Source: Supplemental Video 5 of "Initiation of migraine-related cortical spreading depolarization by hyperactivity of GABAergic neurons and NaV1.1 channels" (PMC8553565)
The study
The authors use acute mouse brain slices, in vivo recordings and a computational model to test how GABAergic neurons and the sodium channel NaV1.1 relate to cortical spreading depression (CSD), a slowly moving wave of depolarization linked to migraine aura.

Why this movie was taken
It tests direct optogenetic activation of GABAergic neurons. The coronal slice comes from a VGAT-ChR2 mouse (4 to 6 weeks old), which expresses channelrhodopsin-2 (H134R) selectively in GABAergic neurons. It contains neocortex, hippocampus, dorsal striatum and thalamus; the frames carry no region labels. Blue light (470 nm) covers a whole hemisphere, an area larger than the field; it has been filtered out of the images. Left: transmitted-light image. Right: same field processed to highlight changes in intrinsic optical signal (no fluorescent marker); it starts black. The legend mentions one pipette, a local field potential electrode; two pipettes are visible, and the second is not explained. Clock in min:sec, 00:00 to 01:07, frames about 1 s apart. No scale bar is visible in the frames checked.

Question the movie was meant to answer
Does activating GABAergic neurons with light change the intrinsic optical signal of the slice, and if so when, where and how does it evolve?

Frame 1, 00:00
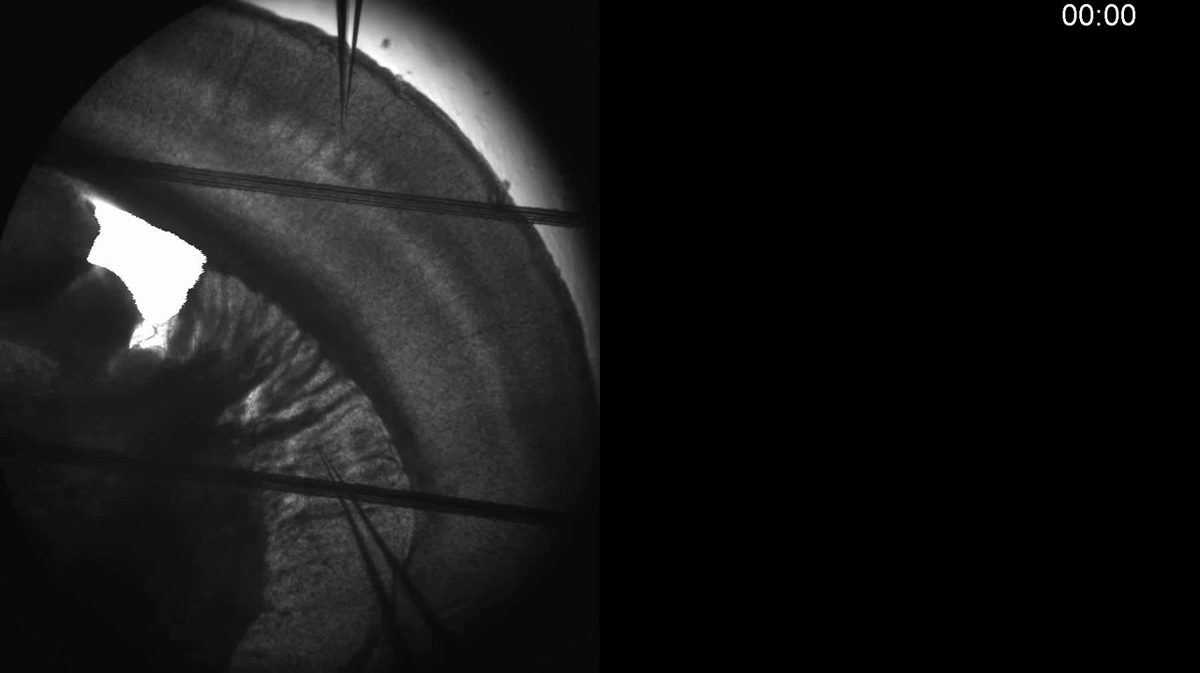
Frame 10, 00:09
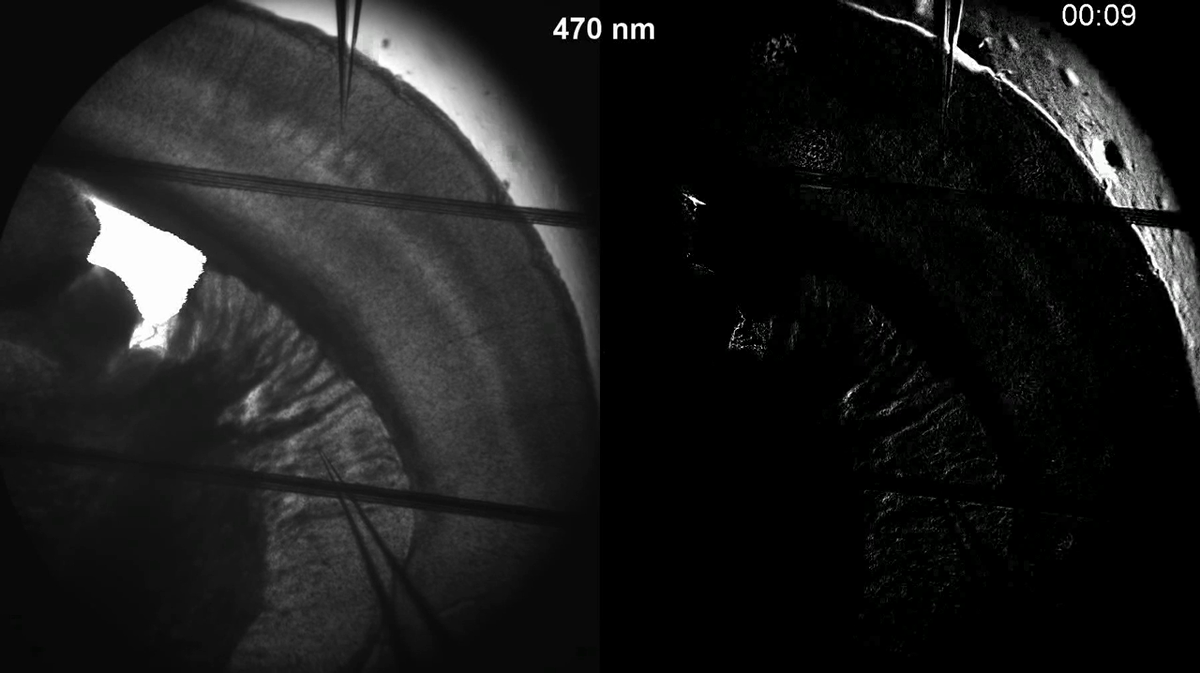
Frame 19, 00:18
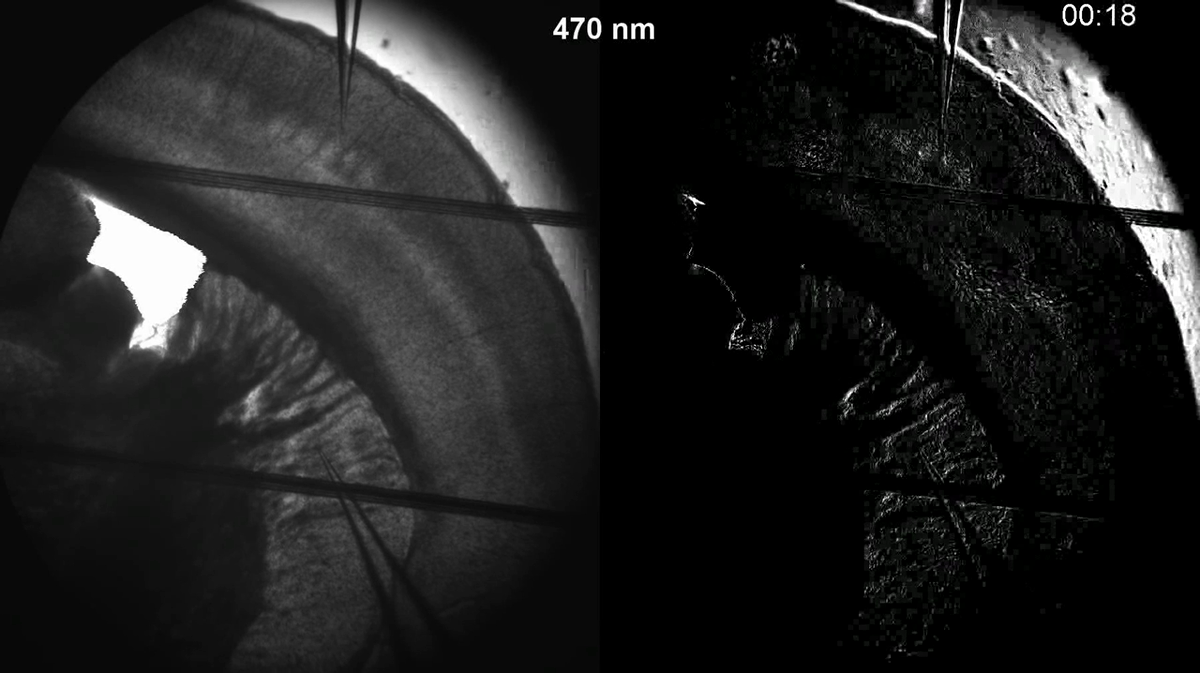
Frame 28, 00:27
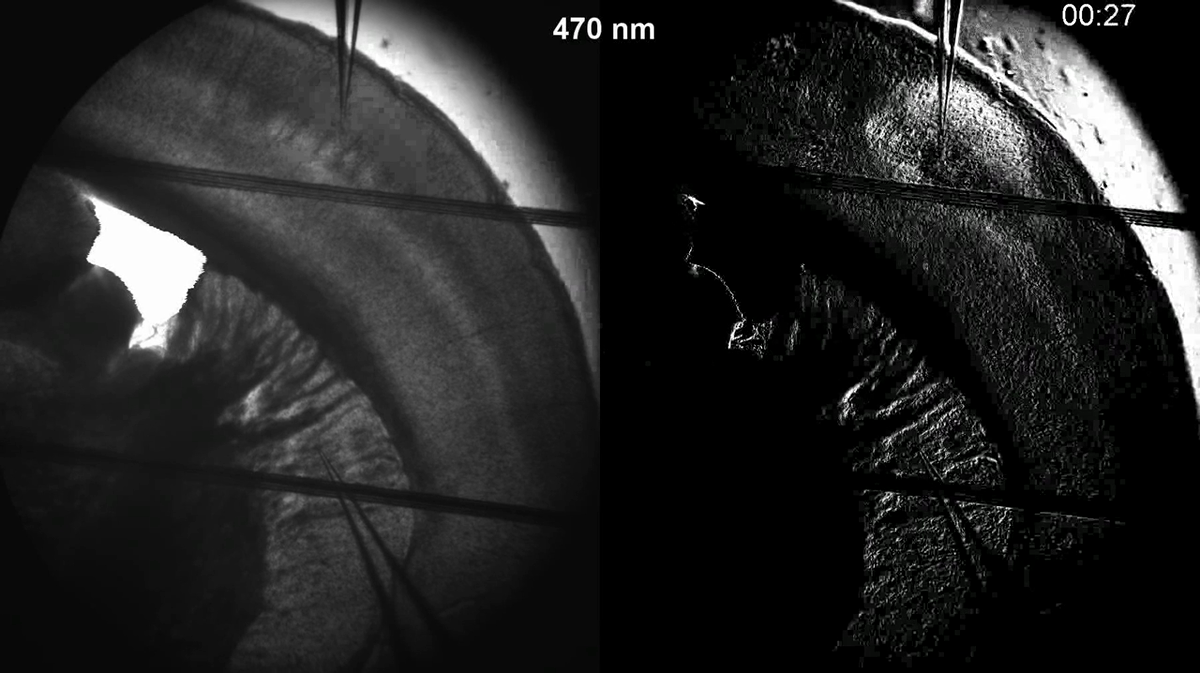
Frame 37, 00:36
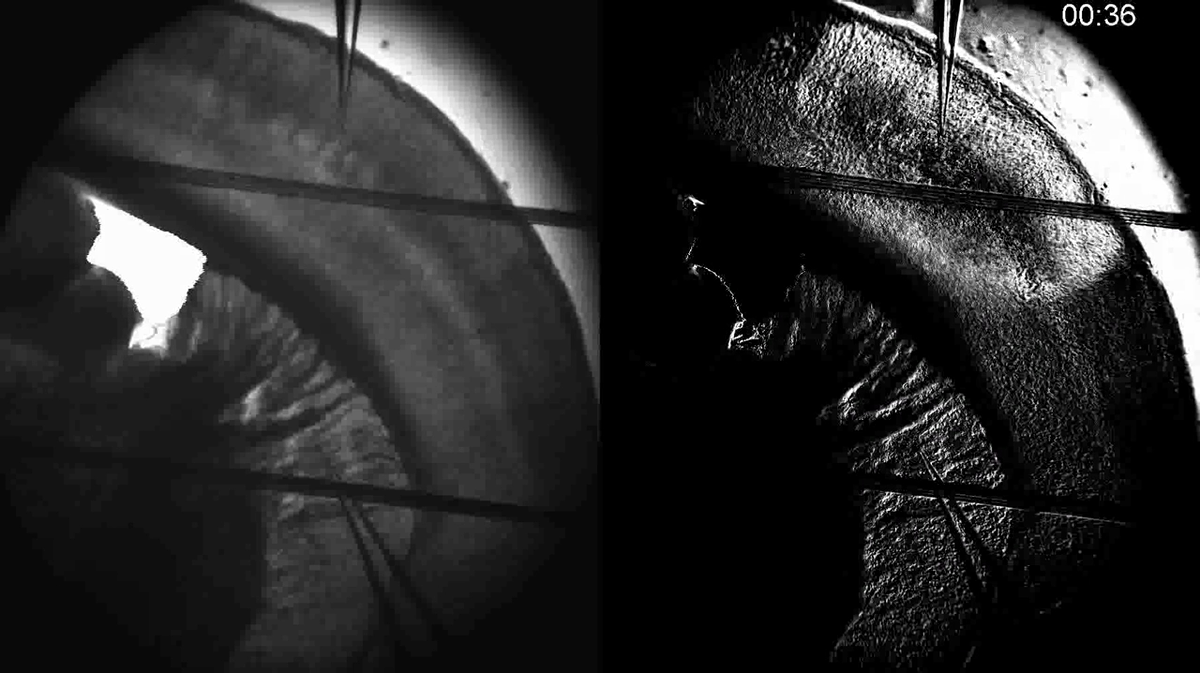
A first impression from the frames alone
One mid-layer focus ignites although the whole hemisphere is lit. Frames: faint spots over the pale patches stand out by 00:18, break from the slow general rise at 00:20-00:21, and merge into the only visible origin of the wave. No other cortical focus appears before or after light-off. Knowledge: layer 4 barrels are a reported origin under oxygen-glucose deprivation. Inference: uniform drive exposes a local low-threshold site, and the weak spots may be a visible precursor lasting a few seconds. If the site repeats between slices, it would point to a cell type or metabolic feature that sets GABAergic ignition.

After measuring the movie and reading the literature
A row of barrel-like patches starts the wave
In the one mouse brain slice filmed with blue light driving inhibitory neurons across a whole hemisphere, the depolarization wave starts from a short row of pale, barrel-like patches in the middle of the cortex, which brighten a few seconds before the wave leaves them.

What is missing comes first. Only one whole-field-light movie exists, so whether ignition favours a layer cannot be tested. There is no barrel stain, beam profile or slice without a cortical pipette. Two findings speak against a general rule: the authors state that the site was variable within neocortex, and of the two toxin-induced waves in Video 1 one starts mainly above the pale patches.

A slice lit over a whole hemisphere could ignite everywhere, at random, or at a favoured place. In this slice (1 of 1) it ignites at one place, in the middle layers, over pale patches that look like whisker barrels.

The observation holds. Light is marked from 00:06 to 00:28. Tissue and bath slowly brighten together, so a general rise is not evidence of activity. After allowing for brightness and drift-sensitive edges, the excess is absent at frames 6-9, reaches z 5.0 at frame 17 and 16.5 at frame 24, and is the largest in the measured cortex from frame 17 to 25. A stricter comparison with matched tissue is mixed: two of four patches stand out at 00:17, three at 00:18, three at 00:19 and 00:20 (one borderline each), all four from 00:21. The faint precursor is thus likely but short, and nothing before 00:16 is secure.

The 'focus' has structure: about four patches 150-170 um apart, over pale raw-image patches, dimmer between at frame 18, at 0.4-0.5 of cortical depth. The match to the pale pattern is good but not exact. The paper's +5 s panel resembles frame 27, putting its zero near 00:21 (inferred), so the patchy stage comes just before. The paper's recordings at light-imposed sites, slow potassium build-up and pyramidal firing about 3 s before ignition, fit this timing. That the patches are barrels, and that they swell from potassium, is inference.

The pipette ends about 160-270 um from the nearest patches, and the earliest onset touches the strip masked around it. The patchy pattern argues against the pipette as sole cause; it may have chosen which patches went first.

Layer 4 barrels are a known origin of anoxic depolarization in rat slices (17 of 30 from one or several barrels), with raised potassium too. What remains new is one slice with a similar site under GABAergic drive without ischaemia. The deciding test: the authors report 103-104 such slices, whose recordings could be scored for ignition layer, barrel overlap and distance from the pipette.

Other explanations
1. Pipette as main cause or contributor (about 25%). For: visible tip near (342,135), 24-40 px (about 160-270 um) from the three nearest patches; the earliest onset touches the masked pipette strip. Against: the row follows pale patches on both sides of the tip; Video 1 b1 starts about 100 px from its pipette. Not excluded.
2. Uneven blue light (about 10%). Profile not given; light comes through the 4x objective. The focus is about 190 px from field centre and other cortex is nearer, so a centred beam would not favour it. Paler, more transparent patches could also pass more blue light. Not excluded.
3. Display or drift for the faint precursor only (about 50% before f17, 25% at f17-19, under 5% from f22). Images are reference-subtracted and contrast-enhanced; bath and striatal stripes also rise; shift up to 0.16 px. Matched controls are mixed until f22.
4. Start below the imaged surface, or under the pipette or thread masks (about 5%).

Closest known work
Nearest opened: PMC5736969, rat barrel cortex slices under oxygen-glucose deprivation; depolarization starts in one barrel (11 of 30 slices) or several (6 of 30), in layer 4, also with raised potassium. Same: barrel-level start in layer 4 by intrinsic optical signal. Differs: energy failure, rat, spread favours layer 4. Left as new: only that a similar site starts the wave in 1 slice under light-driven GABAergic firing without ischaemia, with several patches visible singly beforehand.
PMC8553565 (source, opened): GABAergic ignition, variable site, potassium build-up; no layer found.
PMC12136302 (opened): same method, propagation; passages read give no ignition layer.
PMC4846671 (Bogdanov 2016; could not be opened): cited in PMC5736969 with Kaufmann 2017 (not opened) for preferential start in barrel cortex in vivo.
PMC10408042 (not opened, search only): potassium puffs in layer 2/3, site imposed.

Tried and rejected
Raw-panel difference maps: compression steps (largest at frames 30-31 and 60-61) and quantisation hide early change, so the processed panel was used with matched controls. Half-maximum centroid: captured by edge signal at the pia up to frame 21. Transient arcs in lateral cortex at f19 and f23: single-frame, read as bath debris or compression. Round noisy patch at (212,155), present before light and not growing into a wave: it held the largest residual in most frames before f17, so a faint bright patch alone does not predict ignition. Video 6 for origin depth: masked by light.

